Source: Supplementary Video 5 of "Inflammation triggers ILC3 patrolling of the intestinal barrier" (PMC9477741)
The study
The authors use intravital two-photon microscopy in anaesthetised mice to film ILC3s, immune cells that can make the cytokine IL-22, in the small intestine, and ask how they behave under different conditions. A loop of terminal ileum is exposed, cut open and held under a coverslip at 37 °C.

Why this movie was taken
It shows ileum villi of an untreated Rag2−/− RorcGFP Il22TdT mouse. Rag2−/− mice lack T and B cells; helper T cells can also carry the Rorc-GFP label, so their absence lets ILC3s be followed selectively. Green (GFP) marks Rorc-expressing ILC3s; red (TdT) reports Il22 expression; cells with both look yellow to orange. Blue is Hoechst, which stains nuclei and was given before imaging. Single panel, a 2D projection of a Z-stack (typically 40–60 µm thick, 7 µm steps, one stack every 60 s). The printed clock runs from 00:00 to 29:00, read as min:s. Scale bar 50 µm.

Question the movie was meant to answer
How do villus ILC3s behave over time in mice without adaptive lymphocytes, and does this differ between cells with and without the Il22 reporter?

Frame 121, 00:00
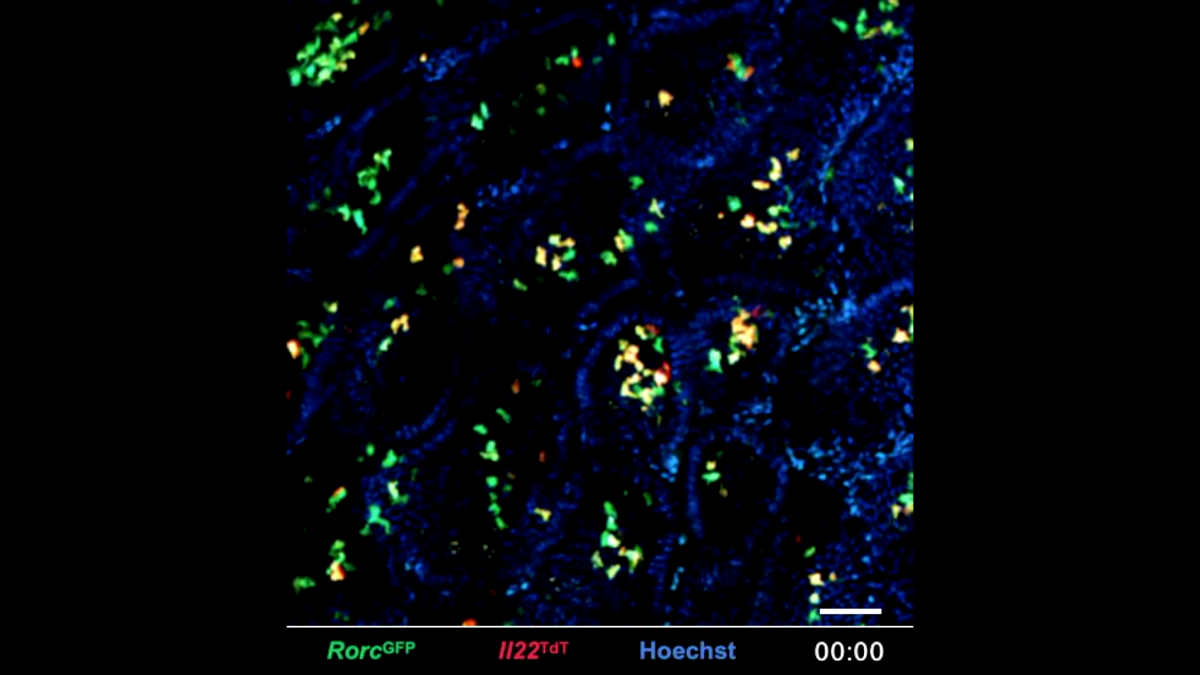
The villi of the ileum each pair an epithelial sheet with a core of lamina propria, where ILC3s live. Hoechst-stained nuclei trace the epithelium as curved bands, most clearly around the central villus, and the Rorc-GFP cells sit mainly inside these outlines. From other work, ILC3s sense IL-23 and IL-1β from neighbouring myeloid cells and release IL-22, which prompts epithelial cells to make antimicrobial proteins and maintain the barrier. Without T and B cells, microbial control falls more heavily on innate cells, and Rag-deficient mice are known to have heightened ILC3 IL-22 production. The movie asks whether these ILC3s patrol or stay put, and whether Il22 expression goes with either behaviour.

At the start, many ILC3s already carry the Il22 reporter with no added stimulus, probably reflecting signals from the resident microbiota. Activation is uneven: the central villus holds a tight cluster of mostly double-positive cells, whereas the group in the upper left corner is largely GFP-only. A few cells show TdT with little GFP, perhaps from low Rorc expression. TdT reports Il22 expression, possibly recent because the protein can persist, and not secretion itself. Some ILC3s are elongated or irregular, compatible with crawling, but one frame cannot establish motility.

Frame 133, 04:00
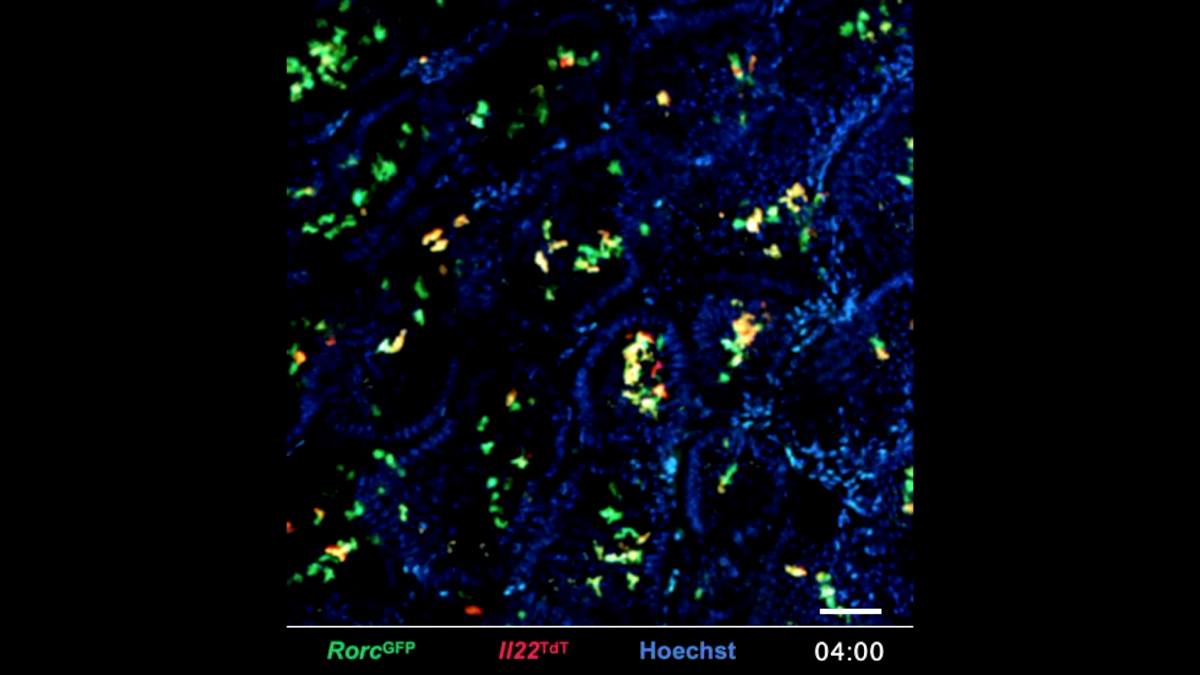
The ILC3s are actively crawling: over four minutes many change shape and position while the epithelial nuclei around them hold still, so tissue drift cannot explain it. Neighbours move independently. In the villus just above and left of the central one, a compact ring of mostly double-positive cells opens up as some cells move toward the adjacent group, and the GFP-only group in the upper left corner loosens. In the central villus the dense cluster rearranges but stays inside the epithelial outline, suggesting local patrolling of the lamina propria.

Both GFP-only and double-positive cells move, so Il22 expression does not by itself mark stationary cells, although a rounded double-positive cell near the top stays almost in place. Bends and elongations fit amoeboid, actin-driven migration, probably at a few micrometres per minute. Colour changes within clusters probably reflect overlap in the projection; four minutes is too short for new TdT to be made and mature.

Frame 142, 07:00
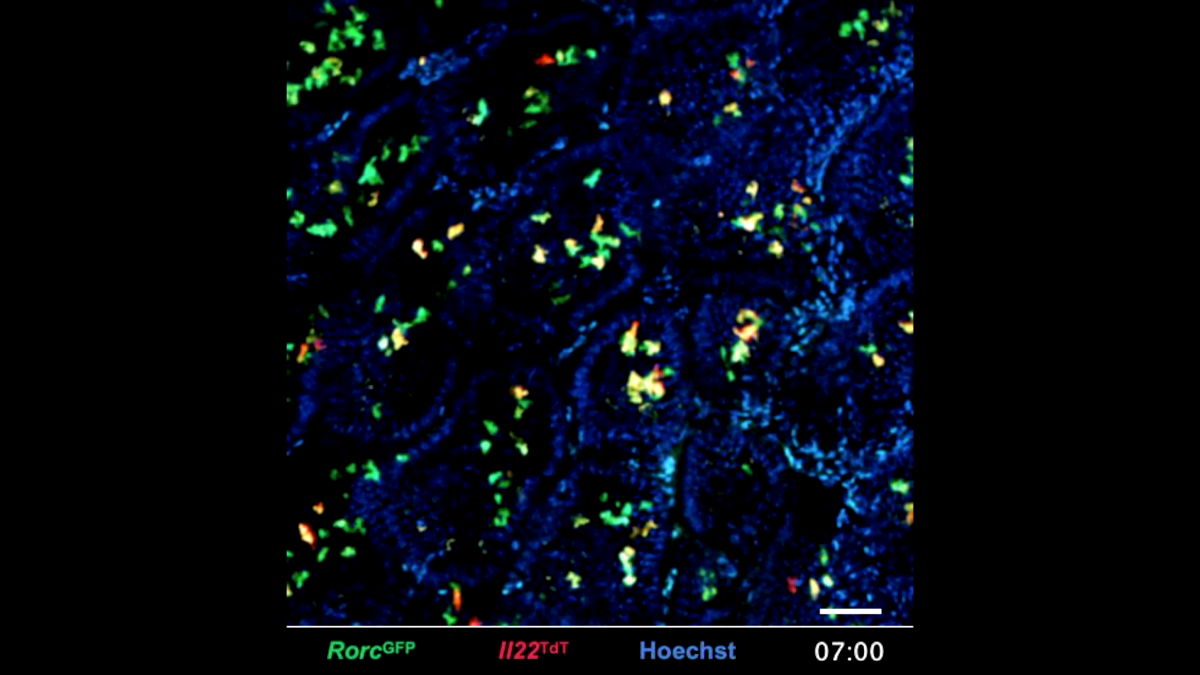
The ILC3s keep patrolling, and their groupings prove temporary: cells join and leave within minutes rather than forming a fixed aggregate. In the central villus, the mostly double-positive cluster parts into upper and lower groups, with a gap opening across its middle by 06:00, yet all stay inside the epithelial outline. To its left, two adjoining double-positive cells separate, while lower in the same region GFP-only cells stretch out and come up against a double-positive pair, though a projection cannot prove contact.

A lone GFP-only cell above the central villus travels about 12 µm in three minutes, roughly 4 µm per minute and gathering speed, supporting the earlier speed estimate. A TdT-bright cell near the top draws away from its GFP neighbours and then looks almost purely TdT, which favours overlap over reporter change. The rounded double-positive cell near the top remains in place, so motility varies among Il22 reporter-positive cells. Such movement probably lets each ILC3 sample several myeloid partners.

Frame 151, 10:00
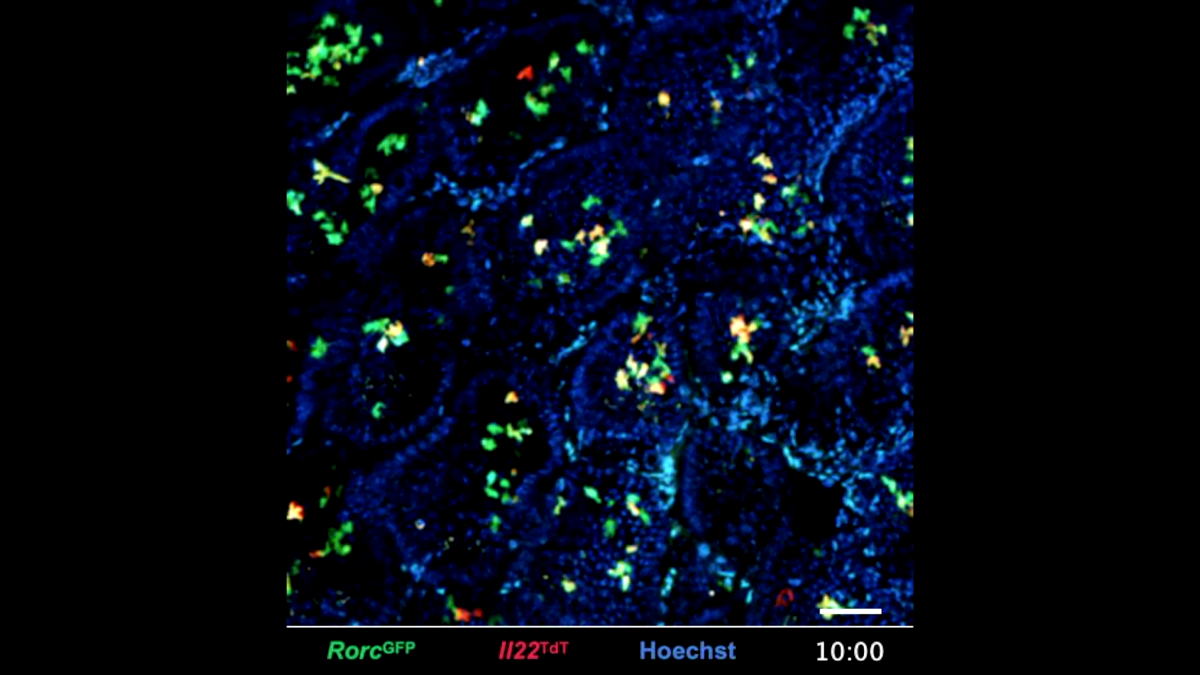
The ILC3s keep reshuffling, and their groups now form as well as dissolve. In the villus to the left of the central one, GFP-only cells that had stretched toward a double-positive pair gather around it by 09:00 and are still packed against it at 10:00. Nearer the upper left, GFP-only cells link into a chain along the inside of their epithelial fold by 08:00, then split by 09:00 into an upper group that compacts and a lower one beside a double-positive cell. Shared chemokine or adhesion cues could hold cells at such sites, but nothing here labels them. In the central villus, the gap closes into a ring at 08:00 and then reopens, so that separation was temporary.

A branched TdT-positive shape forms in the upper left by 10:00; it may be one cell choosing a path or two overlapping cells. The TdT-bright cell near the top moves about 20 µm, away from its GFP neighbours, so strong reporter signal does not prevent crawling; the rounded double-positive cell nearby still stays put. One double-positive cell left of the central group fades, probably by leaving the imaged depth, since TdT is too stable to vanish in minutes.

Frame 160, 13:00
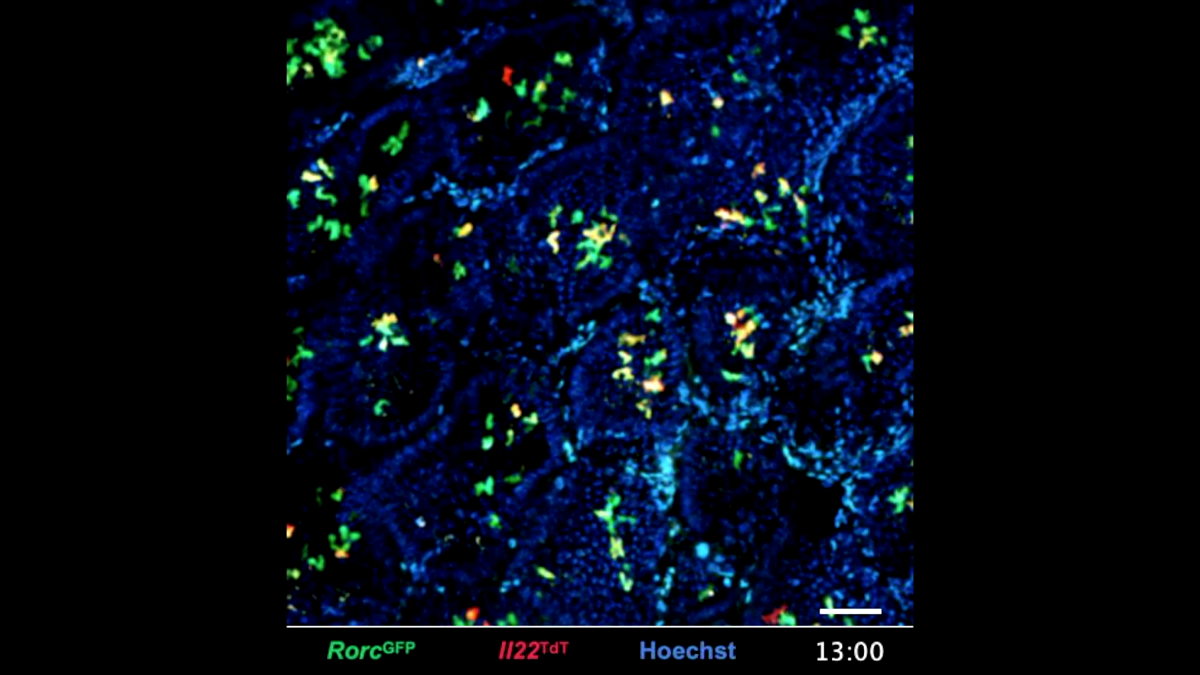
The ILC3s keep remodelling their shape within stable territories: they trade places locally, but no clear crossing of an epithelial outline is seen. In the central villus, double-positive cells stretch and line up by 12:00 into a crescent around GFP-only cells, then separate by 13:00. Curving together this way probably reflects crawling along a shared structure, such as a capillary or stromal fibre, though neither is labelled. Just to the right, a GFP-only cell elongates and swings round beside a double-positive cluster that stays largely in place.

Not all gatherings are so brief: the group in the left villus stays packed together, perhaps held by a local cue, although GFP-only cells slip between the two members of the double-positive pair and part them by 11:00. The TdT-bright cell near the top continues the same way at about 5 µm per minute, while the rounded double-positive cell still barely moves. Left of the upper-middle cluster, one double-positive cell brightens as its neighbour dims, supporting movement in depth over changing Il22 expression.

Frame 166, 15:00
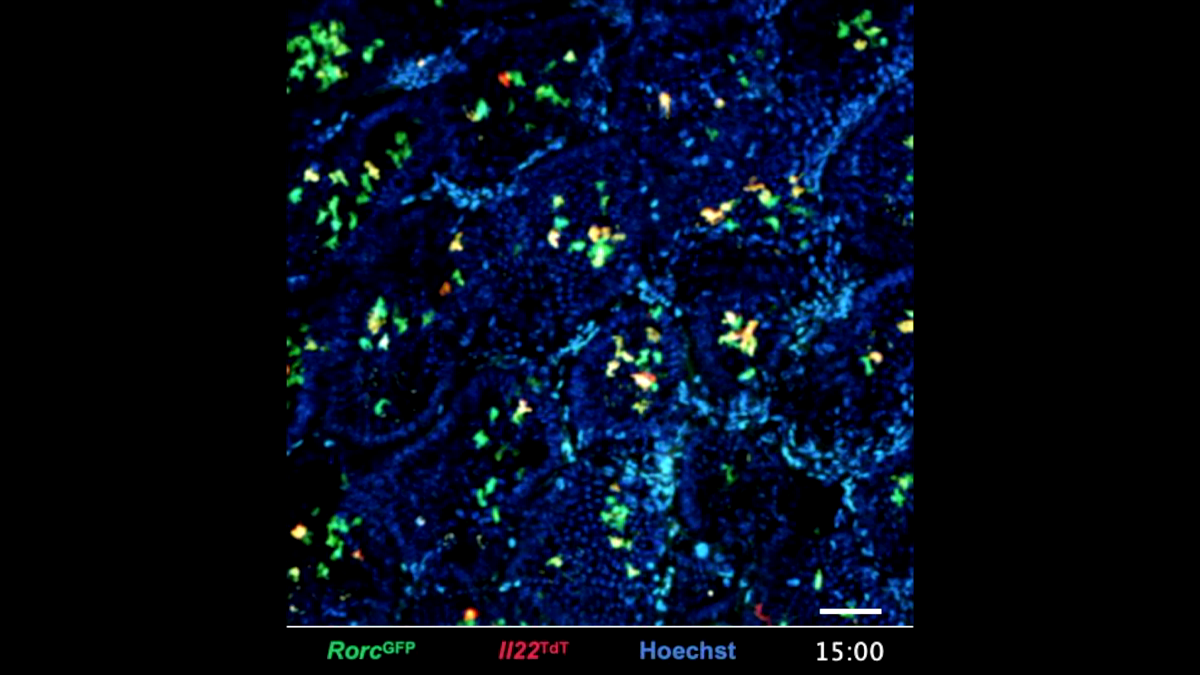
The ILC3s alternate between crawling and pausing, and one of the more lasting gatherings now loosens. In the left villus, one GFP-only cell moves away from the double-positive cells by 14:00, so whatever cue held the group acted for minutes and was not a stable anchor. A second GFP-only cell farther out brightens nearly in place from a faint signal already there, so it is probably rising into the imaged depth and not leaving the group.

The TdT-bright cell near the top stops travelling and rounds up, while a GFP-only neighbour closes about 9 µm to lie beside it. Retracting the leading edge would explain the change of shape; the meeting could be chance or signalling, and the projection cannot prove contact. Between the left villus and the upper-middle cluster, a weak TdT-positive cell appears to slip about 20 µm past a nearly stationary GFP-only cell, mostly within the first minute. In the upper-middle cluster, GFP-only cells draw in their branches and become compact. Movement and arrest therefore occur in both reporter classes, with no obvious link to Il22 expression.

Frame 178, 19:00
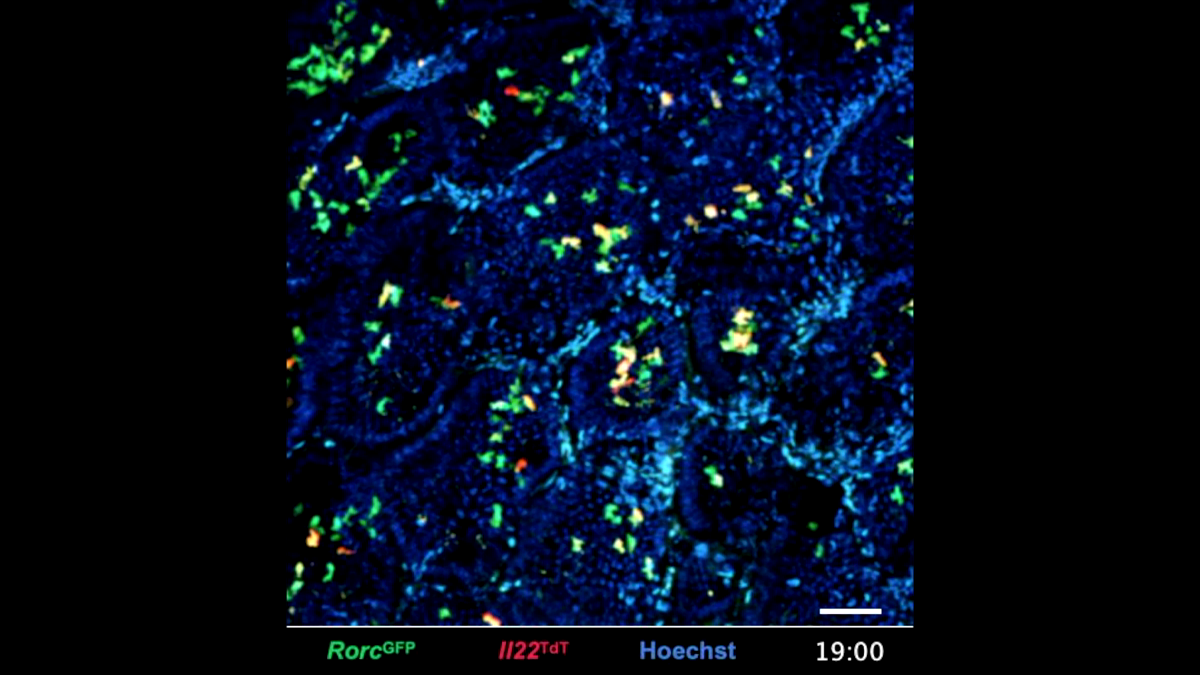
The ILC3s go on regrouping within their own villi, and the central villus now shows its clearest gathering so far. Scattered double-positive cells close up by 17:00 into a column along one side of the core, still together at 19:00, with GFP-only cells beside it. A shared path or local cue could align them, though neither is labelled.

In the left villus, double-positive and GFP-only cells string out end to end at 18:00; by 19:00 one double-positive and one GFP-only cell have drawn together farther up, leaving the pale cell at the base. Nearby, a GFP-only cell elongates toward the weakly TdT-positive cell and ends up against it, although that cell itself shifts about 13 µm; contact cannot be proven. Lower in this villus, a crescent-shaped GFP-only cell keeps both place and shape, so immobility is not confined to reporter-positive cells, unless it is a dying cell or debris.

A TdT-bright cell appears between the left and central villi by 17:00, while a double-positive cell higher up thins and vanishes; both probably changed depth. The TdT-bright cell near the top resumes slowly, at roughly 3 µm per minute.

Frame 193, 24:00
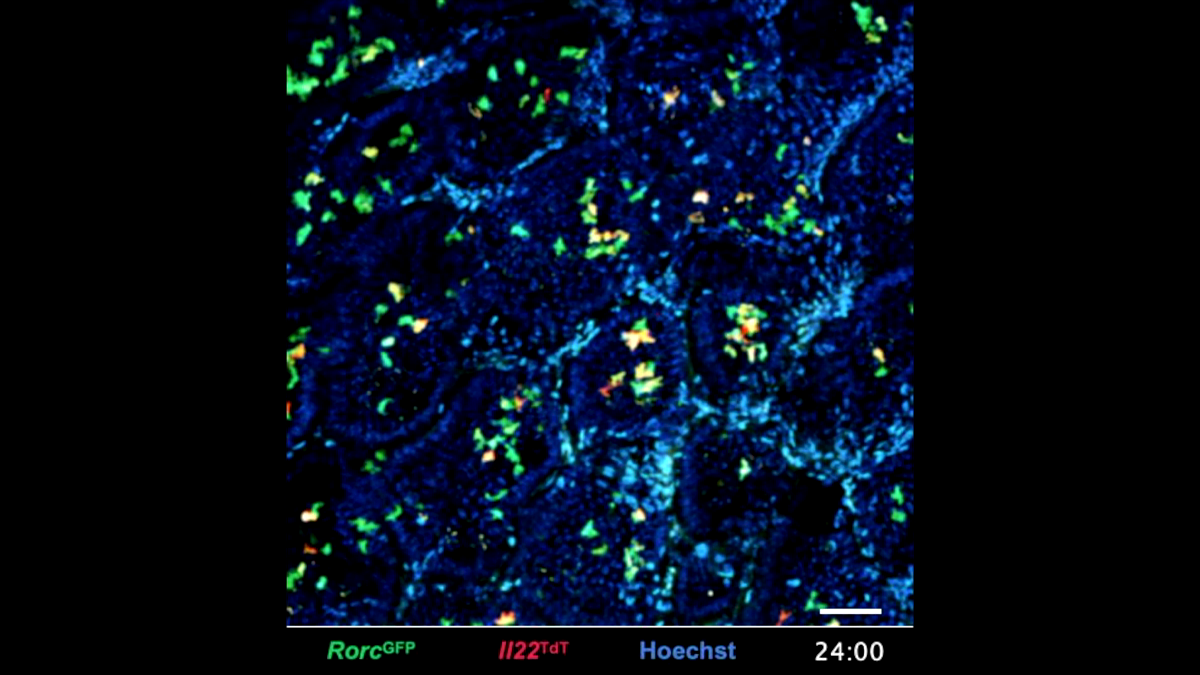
The ILC3s reverse their latest gathering: the column in the central villus opens into a ring by 21:00, then separates into upper and lower groups by 23:00 that tighten by 24:00. This repeats the earlier split, so these cells seem to circulate within one core rather than disperse. The mostly double-positive cluster just to the right also opens and regroups without leaving its epithelial outline.

In the villus below that cluster, a bright GFP cell with weak TdT lies against a dimmer GFP-only one. The bright cell stretches to almost 30 µm at 21:00 and shortens toward its far end by 22:00, probably as actomyosin contraction pulls up its rear, while the dimmer cell withdraws the other way. The TdT-bright cell near the top covers about 29 µm, fastest in the first two minutes, slowing among GFP-only cells; local contacts or crowding could brake it. The rounded double-positive cell there still holds position but pushes out a process from 22:00, so it is alive and not simply inert. The GFP-only crescent in the left villus does not move, so movement and immobility again occur in both reporter classes.

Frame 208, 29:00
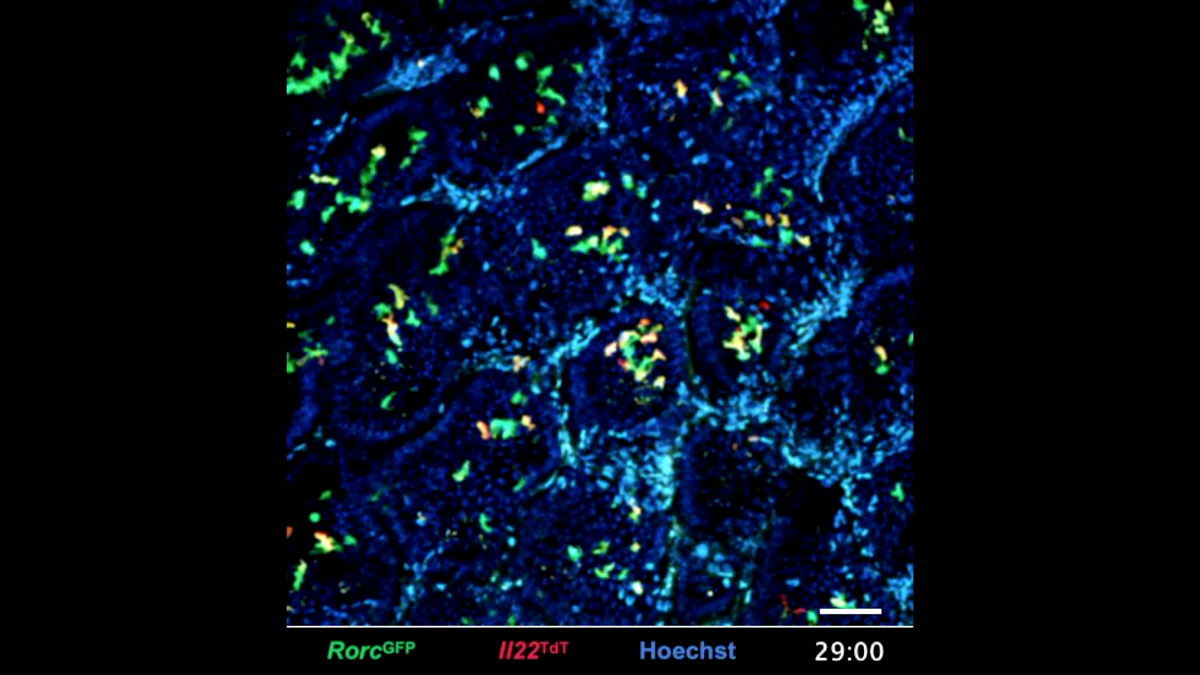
The ILC3s keep crawling and regrouping to the end, and a long-stationary cell now sets off. The rounded double-positive cell near the top leads with the process it had put out and moves about 11 µm by 29:00, so its long stillness was a pause and not a fixed state. The TdT-bright cell nearby moves about 10 µm by 26:00, then stops and rounds up.

In the villus just below and left of the central one, scattered GFP-only cells draw together by 26:00 into a knot that persists, with some loosening, to 29:00, with a double-positive cell on either side. A mainly GFP cell parts from the outer double-positive cell and heads away at about 5 µm per minute, so gathering there is selective; an unlabelled local cue may hold the others. In the central villus, the two groups rejoin by 27:00, supporting circulation within one core.

The GFP-only crescent stays put and narrows only slightly, so debris is not excluded. A TdT-positive cell brightens between villi, probably from another depth.

Overall, ILC3s patrol locally without adaptive lymphocytes, and both reporter classes crawl and pause.

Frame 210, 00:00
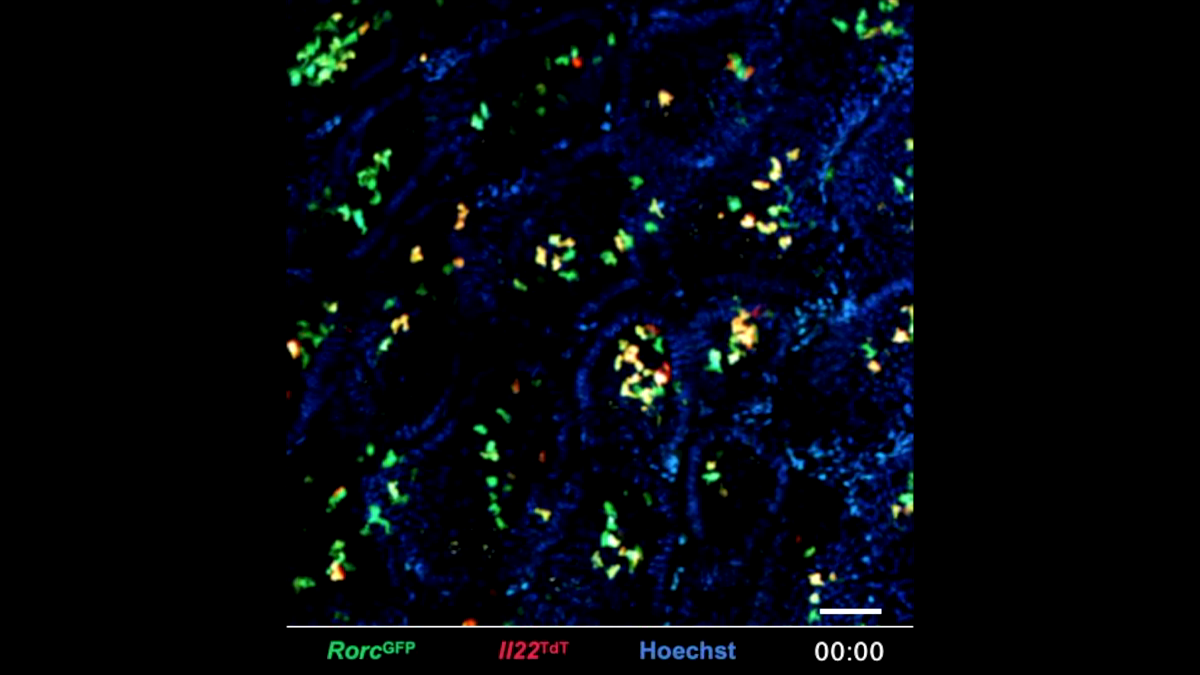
The ILC3s have not jumped back to an earlier arrangement: the clock has reset to 00:00 and the opening groupings return, so the recording has restarted. Comparing start with end instead shows half an hour of patrolling. The central villus keeps its mostly double-positive population within the same epithelial outline while its internal arrangement changes, whereas the compact GFP-only group in the upper left corner ends more scattered. This supports local retention with continual reshuffling.

The TdT-bright cell near the top ends about 46–48 µm from its start, less than the summed path in earlier notes, as expected of a cell that turns and pauses. The rounded double-positive cell ends about 15–18 µm away, nearly all of it covered in the last five minutes.

About twice as many Hoechst-stained nuclei are visible at 29:00, mostly where the field was dark at the start, and those already visible are only about a third brighter. Tissue slowly shifting in depth, with some continued dye uptake, would explain this and could make some cells appear or vanish. Sideways drift is only about 3 µm, so it does not explain neighbours moving independently.

